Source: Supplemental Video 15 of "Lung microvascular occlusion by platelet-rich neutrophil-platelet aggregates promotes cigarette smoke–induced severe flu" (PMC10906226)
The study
The authors expose wild-type male C57BL/6J mice to cigarette smoke or room air for 4 weeks, then give a mild intranasal dose of influenza A virus (PR/8/34 H1N1), and use intravital multiphoton microscopy of the intact, immobilised left lung to watch blood cells in the living, anaesthetised, ventilated animal.

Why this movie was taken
It follows individual cells in the lung of one smoke-exposed, infected mouse, 4 days after infection. Single panel, a cropped 2D time series of one field. Purple (pseudocolour): FITC-dextran injected into the blood, marking the microcirculation. Red: neutrophils (AF546 anti-Ly6G). Green (pseudocolour): platelets (V450 anti-CD49b). Unlabelled erythrocytes can appear as dark cells within dye-filled vessels; other dark regions are not labelled in the frames. The printed clock runs from 0.0 to 9.9 min over 159 frames, about 3.8 s apart if evenly spaced. The scale bar carries no number; the matching figure panel gives 10 µm, but it is unsure whether that applies to this bar.

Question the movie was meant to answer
How do the individual neutrophils behave over about 10 min, in position, shape and relation to the vessels and platelets?

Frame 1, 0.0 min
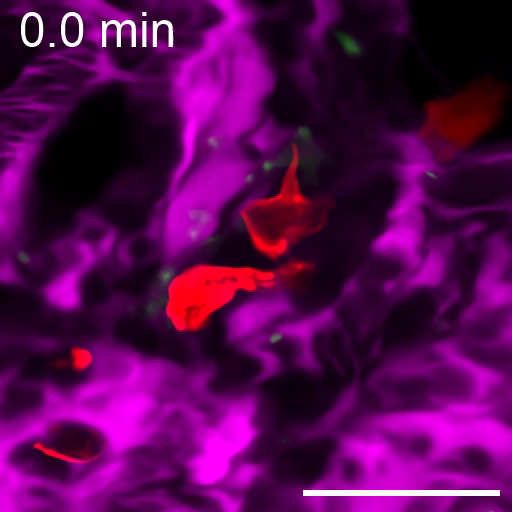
The lung's gas-exchange wall is a mesh of capillaries wrapped around air spaces, and many capillaries are narrower than a neutrophil, so neutrophils must deform to pass and normally linger there as a reserve. During influenza infection, chemokines and activated endothelium can make them arrest, crawl and cross into tissue or airspace, and platelets can bind them. This movie asks which of these behaviours individual cells show in a smoke-exposed lung four days after infection.

FITC-dextran fills an irregular capillary network around dark areas, which could be airspace, tissue or dye-excluding cells. Several neutrophils are present in different shapes. The strongly Ly6G-positive central cell looks polarised, with a broad, rounded body and a narrowing, finger-tipped end; which end leads cannot be known yet. Its neighbour is angular with a thin spike, suggesting a protrusion or a tethered tail. Both lie largely in dye-poor space, but a cell plugging a capillary also displaces plasma, so their compartment is unresolved. Toward the lower left, another neutrophil shows a Ly6G rim around a dark interior and is bordered by dye, so it is probably intravascular. Platelets are sparse and small; a few sit against the central cell's rounded end and near the spike, but proximity alone does not prove binding.

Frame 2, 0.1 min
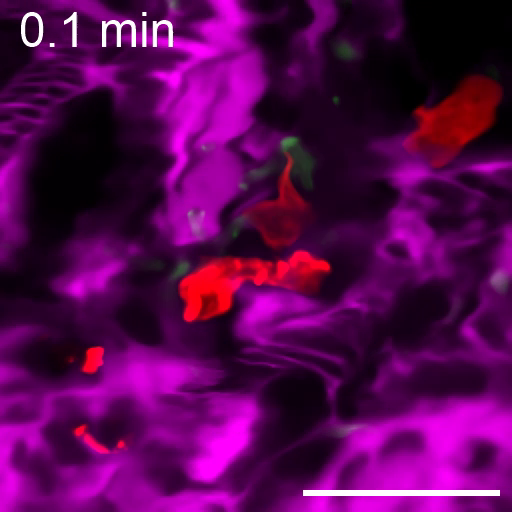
Over these few seconds the neutrophils mostly stay where they are, while breathing and heartbeat probably shift the lung through the imaging plane. Capillaries and neutrophils change outline together, and some vessels look streaked, so the brighter Ly6G on the upper-right cell and the altered arc of the lower-left one more likely reflect a new optical slice than activation or crawling.

That slice revises my first reading of the central neutrophil. Its finger-tipped end now runs through a beaded neck into a second Ly6G-positive lobe, where only a dim, separate patch was visible before. It is probably one cell stretched along a narrow path, with its soft, segmented nucleus and cortex deforming to fit, although two touching cells remain possible. Such rapid growth of a lobe that size is unlikely.

The neighbour keeps its spike, and a larger patch of platelet signal now borders its tip. Persistent closeness makes platelet contact more plausible, but tethering would require them to move together.

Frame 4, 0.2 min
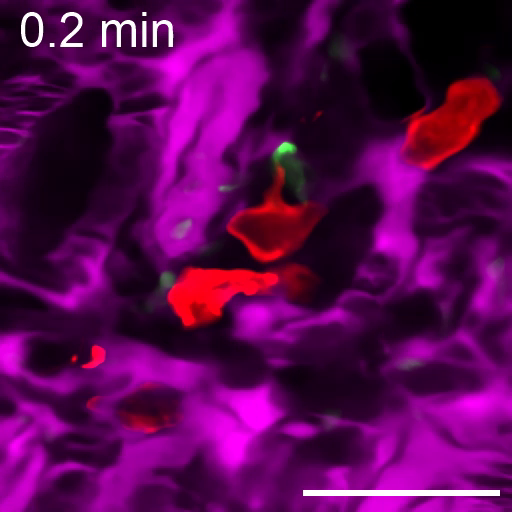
The neutrophils seem to hold different footings: most stay put, while the lower-left one may be sliding along its capillary. That cell's Ly6G rim first closes into an oval bordered by plasma dye, which strengthens the intravascular reading. In the last few seconds a similar oval lies about one cell width further toward the centre, while the small Ly6G-positive cell beside it hardly moves. If this is the same cell, the step is too quick for typical crawling and more like passive sliding in flow. A new slice through a neighbouring cell would look similar, and a small Ly6G remnant left behind could be a trailing tether or a separate cell.

The central neutrophil's far lobe is dim and separate again, so the bridge comes and goes with the focal plane; one cell or two remains open. The spiked neighbour spreads two side corners, and its spike stays against the platelet patch. They shift together, as tethering requires, but so does the nearby tissue.

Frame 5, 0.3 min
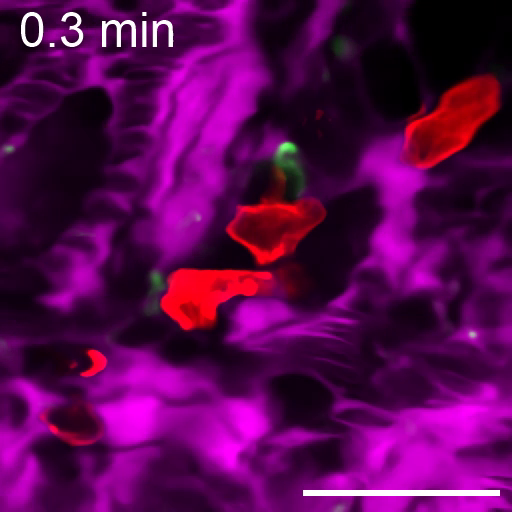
The lower-left neutrophil now looks less like a cell carried along by steady flow. A Ly6G-rimmed oval again lies on the far left, near the original position, and plasma dye fills much of the space where the oval sat at 0.2 min. The swing is about a cell width each way, while the small Ly6G-positive cell beside it barely shifts, so lung motion alone is a poor explanation. Either one loosely held cell rocks back and forth in pulsing flow, or two cells are being seen at different depths. The dye-filled space still supports an intravascular site.

The other neutrophils hold their positions, as arrested or wedged cells would. The spiked neighbour's spike is now dimmer and broader, and one corner is a rounded lobe. Cortical remodelling could do this, but so could a new slice. Platelet signal curves along the spike, and another patch stays at the central cell's rounded end as both shift slightly. Persistent contact favours adhesion without proving it.

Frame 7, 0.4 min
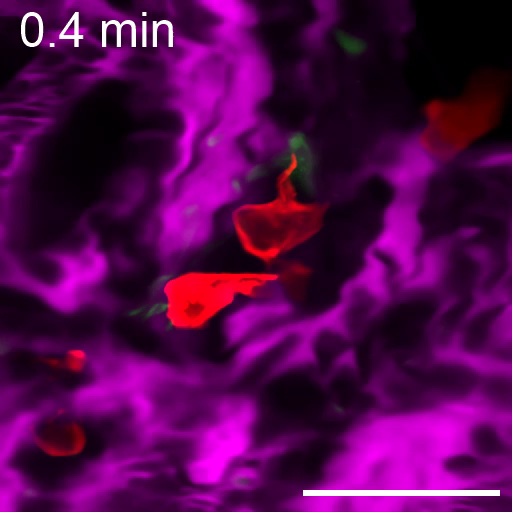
The two middle neutrophils stay anchored while platelets remain at the same points on their surfaces. The neighbour's spike sharpens into a thin, kinked process running up to and alongside the platelet patch, so its dim, broad look at 0.3 min was probably focal rather than cortical remodelling. A persistent, slender spike fits a tether or retraction fibre held at its tip, though a thin protrusion is also possible.

At the central cell's rounded end, the platelet signal changes from a compact patch to strands trailing away from the cell. Flow could be drawing out loosely attached platelets, but lung motion during scanning could smear them too. Faint platelet specks in the nearby wide vessel appear in different places, as circulating platelets would, whereas those beside the neutrophils persist; this strengthens adhesion.

The lower-left oval rounds up but keeps its place, to within the lung's jitter, so it has not been swept away since 0.3 min. A dye-free area now borders it, leaving its vascular position less certain. The upper-right neutrophil dims and blurs, probably from leaving focus.

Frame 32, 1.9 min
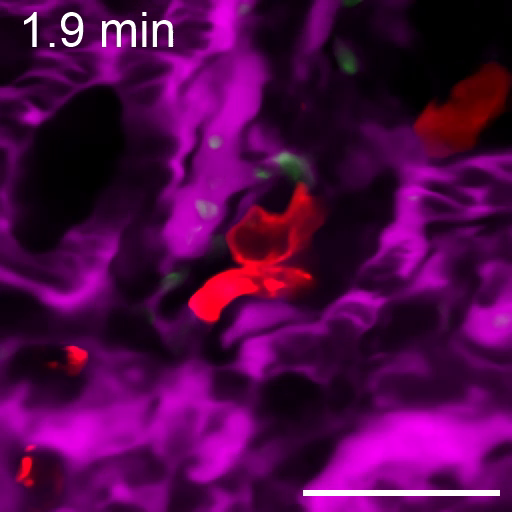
The central neutrophil now appears to be crawling, slowly, along a narrow path, with its finger-tipped end leading. Its rounded end has drawn in by roughly a fifth of a cell length, while the far lobe has become brighter and repeatedly joins the body. The small neighbouring Ly6G-positive cell has held its place, so lung motion alone is a poor explanation. The joined lobe favours one cell, probably using actin-driven extension at the front and myosin contraction at the rear.

Platelets once against that rounded end now lie behind it across a gap, so my case for firm adhesion there is weaker.

The spiked neighbour reshapes around a third body. From about 1.3 min a round, dye-excluding body is clear between it and the platelet signal, which forms a cap on that body's far side; the spike has become a short, broad arm along the body's flank. The platelets may therefore sit on this body, perhaps an erythrocyte or unlabelled leukocyte, rather than directly on the spike. The neighbour and the central cell were separated by a dark gap until about 1.6 min and now touch. The upper-right cell stays elongated in place, and the lower-left one remains nearby, its shifting outline still inseparable from lung motion.

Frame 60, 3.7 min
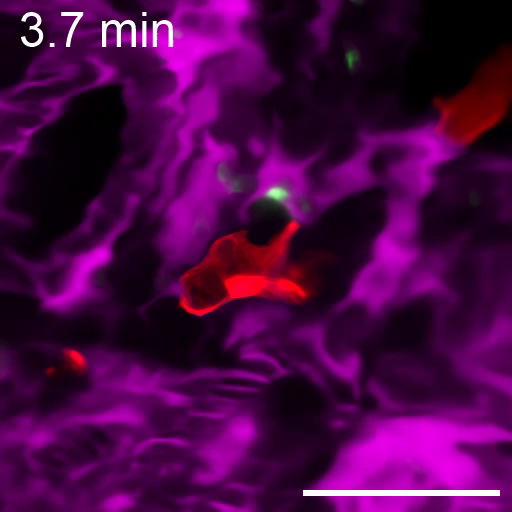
The two middle neutrophils are now moving past each other in opposite directions. The central cell keeps drawing in its rounded rear, while a dim Ly6G-positive fringe at its far end spreads into a dye-free oval space ahead of it. It is probably still advancing but turning out of the imaging plane, rather than only shortening. The spiked neighbour has spread into the vacated space, ending in a Ly6G-rimmed lobe. This advance persists while the small neutrophil nearby stays put, so it is probably crawling led by actin, with the spike as a trailing tail.

The neighbour's rear arms still cradle the platelet-capped, dye-excluding body, which has moved the same way but less than half as far. That fits partial dragging, or a shared shift of surrounding tissue.

The lower-left neutrophil has gone. Around 2.2–2.5 min it appeared up to two cell widths further along the plasma-filled space, swinging back once, and then disappeared, with dark ovals resembling erythrocytes in its place. Flow probably carried it off or out of the plane. The upper-right neutrophil has begun to slide outward, from about 3.3 min, and plasma starts to fill behind it.

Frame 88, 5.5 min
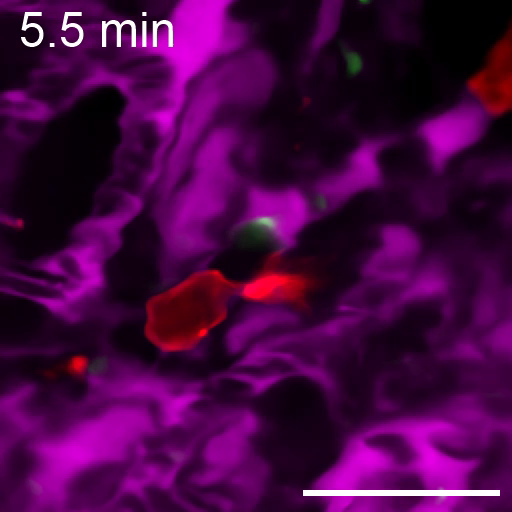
The spiked neighbour keeps crawling, and now its rear follows: its body has advanced nearly a cell width since 3.7 min, lies beyond the central neutrophil's rear and has rounded into a compact oval, with only a thin neck near the central cell. The small neutrophil nearby has not moved, so this is migration, probably with myosin contraction gathering up the rear after the front advanced.

The strand beside the dye-excluding body still belongs to this neighbour. It can be followed from the neck, along the underside of that body and up its flank toward the platelet cap, passing just over the central cell, which explains why the two can seem joined. The platelet-capped body has shifted the same way as the neighbour, by less than half as much, consistent with being adhered and dragged, though flow or tissue shift could contribute.

The central cell's bright part has shortened further, while its dim far end persists in the dye-free space ahead, so part of it probably lies outside the plane.

The upper-right neutrophil continues outward by about a third of its length, and dextran fills the channel behind it. Plasma replacing the cell suggests it is travelling inside a capillary rather than through tissue.

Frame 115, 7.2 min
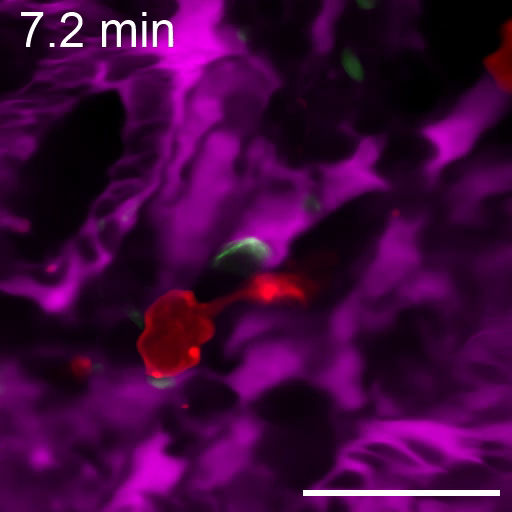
A large CD49b-positive mass has just passed through the neighbouring vessel. It appeared suddenly at 5.6 min, about two neutrophil lengths long, as a speckled mesh filling a dye-filled vessel; it then sat in the adjoining segment, shortened, and was gone by 6.1 min, with plasma flowing in behind. It is probably a loose platelet aggregate in transit, although a megakaryocyte or a fragment of one is possible, since these also reach lung capillaries [PMC9745136]. It never touched the migrating neutrophil. A folded neutrophil also flashed through the lower-left vessel near 6.5 min.

The leading neutrophil has pulled farther from the central one, and its neck has roughly doubled in length into a tapering retraction tail. The tail overlaps the central lobe, but that lobe can be followed back to the separate, strongly Ly6G-positive cell of the first frames, so it is a second neutrophil, not this cell's rear.

The platelet-capped body has shifted about as far as the neutrophil and stretched along its rear, strengthening the case for dragging. Plasma now fills the neutrophil's starting place, favouring an intravascular route. One platelet stays flattened against its front for several seconds. The upper-right neutrophil advances further.

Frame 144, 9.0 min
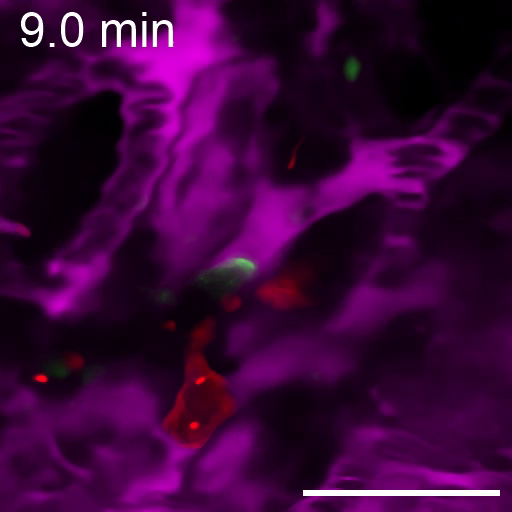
The leading neutrophil has separated from the central neutrophil and squeezed onward, about a cell width farther, its body narrowing between dye-filled vessel segments. Its tail no longer overlaps the central cell and ends in a rounded knob beside the platelet-capped body, then thins and looks beaded. A second fine strand, at that body's other end, also ends in a bulb. These are probably membrane tethers left by lagging rear adhesions, and both lie where the neutrophil's arms had cradled the capped body. True fragmentation is unproven because pieces may leave focus. The central neutrophil's bright rear has kept withdrawing slowly, with its dim far part still in the dye-free space.

The capped, dye-excluding body has moved much less than the neutrophil, so close dragging is less convincing than I suggested. Plasma meets its platelet-covered face, consistent with a capillary plug. The platelet at the neutrophil's front is gone, so that contact was not lasting.

The upper-right neutrophil left view at about 7.7 min, and from 8.2 min its plasma-filled channel shows dark bands, probably passing erythrocytes, strengthening the intravascular reading. Platelets, which had come and gone around the small stationary Ly6G-positive cell for several minutes, are now there in nearly every frame.

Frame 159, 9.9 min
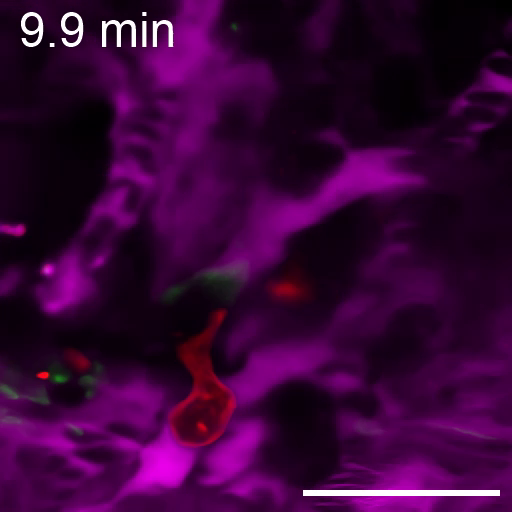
The leading neutrophil has nearly paused, its body rounding up while it keeps a tapered tail. Its front directly meets dextran-filled plasma, which favours a position inside a capillary, though one optical slice cannot exclude entry into the wall. The tail repeatedly appears continuous out to its knob beside the platelet-capped body, so the beading I described at 9.0 min was probably focal, not fragmentation. A broad tail base and a side strand fit incomplete rear retraction, with adhesion or a tight passage holding the rear back. The two Ly6G-rich spots in the body could be internalised antibody or membrane folds.

The central neutrophil now shows only a small, fading patch at the edge of the dye-free space, as expected if most of it has left the plane; whether it entered tissue, airspace or a dye-poor vessel cannot be told. Platelets persist around the small stationary Ly6G-positive cell, making a local aggregate more plausible, while banded capillaries suggest that erythrocyte flow continues nearby.

Over ten minutes, these neutrophils behaved differently: one migrated and stretched, one withdrew its rear and slipped out of the plane, others left along vessels, and a small one stayed put among platelets.

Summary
Lung neutrophils often have to deform to pass capillaries narrower than themselves, where they can linger, block plasma and crawl. Here, two neighbouring neutrophils first held their places, separated by a narrow dark gap, while the tissue rocked with lung motion. They touched from about 1.7 min, as the strongly Ly6G-positive central cell withdrew its rounded end. Its neighbour entered that path at about 2 min and the central cell's rear left it at about 3.5 min, so the two moved oppositely. The central cell's far end spread into a dye-free space and faded, probably leaving the plane. The neighbour migrated on, drew out a tail (7.2 min), cleared the central cell, squeezed onward by 9.0 min and nearly paused by 9.9 min. Its tail tip stayed beside a platelet-capped, dye-excluding body, which followed more slowly. The upper-right neutrophil slid outward from about 3.3 min and left by 7.7 min along a channel that refilled with plasma. The lower-left neutrophil was gone by about 2.7 min. A large CD49b-positive mass crossed a nearby vessel at 5.6–6.1 min. A small Ly6G-positive cell stayed, with platelets around it intermittently, then persistently from about 8 min.

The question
The movie answers this partly. Individual behaviour clearly differs: one neutrophil stretches and migrates, a second withdraws its rear and slips out of plane, others leave along vessels, and a small Ly6G-positive cell remains in place. Shape change is clear, especially the tail at 7.2 min and the rounded body with tapered rear at 9.9 min. Vessel position is probable for the migrating and upper-right cells: plasma replaces them and meets the migrating cell's front, but one plane cannot exclude entry into the wall. The central cell's destination is unresolved. Platelet contact is only suggested: some early contacts were lost, while the tail stayed beside the platelet-capped body. One smoke-exposed, infected mouse cannot show what smoke or virus contributes.

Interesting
1. Neutrophil departure may reopen capillaries. Plasma fills the upper-right cell's place from about 3.5 min and the migrating cell's starting place by about 5.5–6.2 min; dark bands, probably erythrocytes, appear in the upper-right channel from 8.2 min. I am moderately sure of the sequence, but not of cause; a focal shift could contribute. Volumetric imaging with labelled erythrocytes, and blocking integrins, would test it.

2. The migrating neutrophil seems held at its rear, beside a capped dark body that it cradled from about 1.3 min. I am fairly sure of the stretching and that the central lobe is a second cell, since a gap separated them at first; I am unsure what holds the tail. The cap could be platelets on an erythrocyte or leukocyte, but CD49b also appears on mouse NK cells [PMC8935775], so it could be that cell's own surface. A membrane reporter, fast z-stacks and co-labelling of CD41, NK1.1 and erythrocytes would decide.

3. The CD49b-positive mass at 5.6 min was about two neutrophil lengths long, shortened and cleared within about half a minute. A platelet aggregate in transit is my best guess; a megakaryocyte or its fragment is possible, since megakaryocytes reach the lung vasculature [PMC9745136]. CD41 and a nuclear label would separate these, and air-exposed mice imaged equally long would show whether smoke matters.

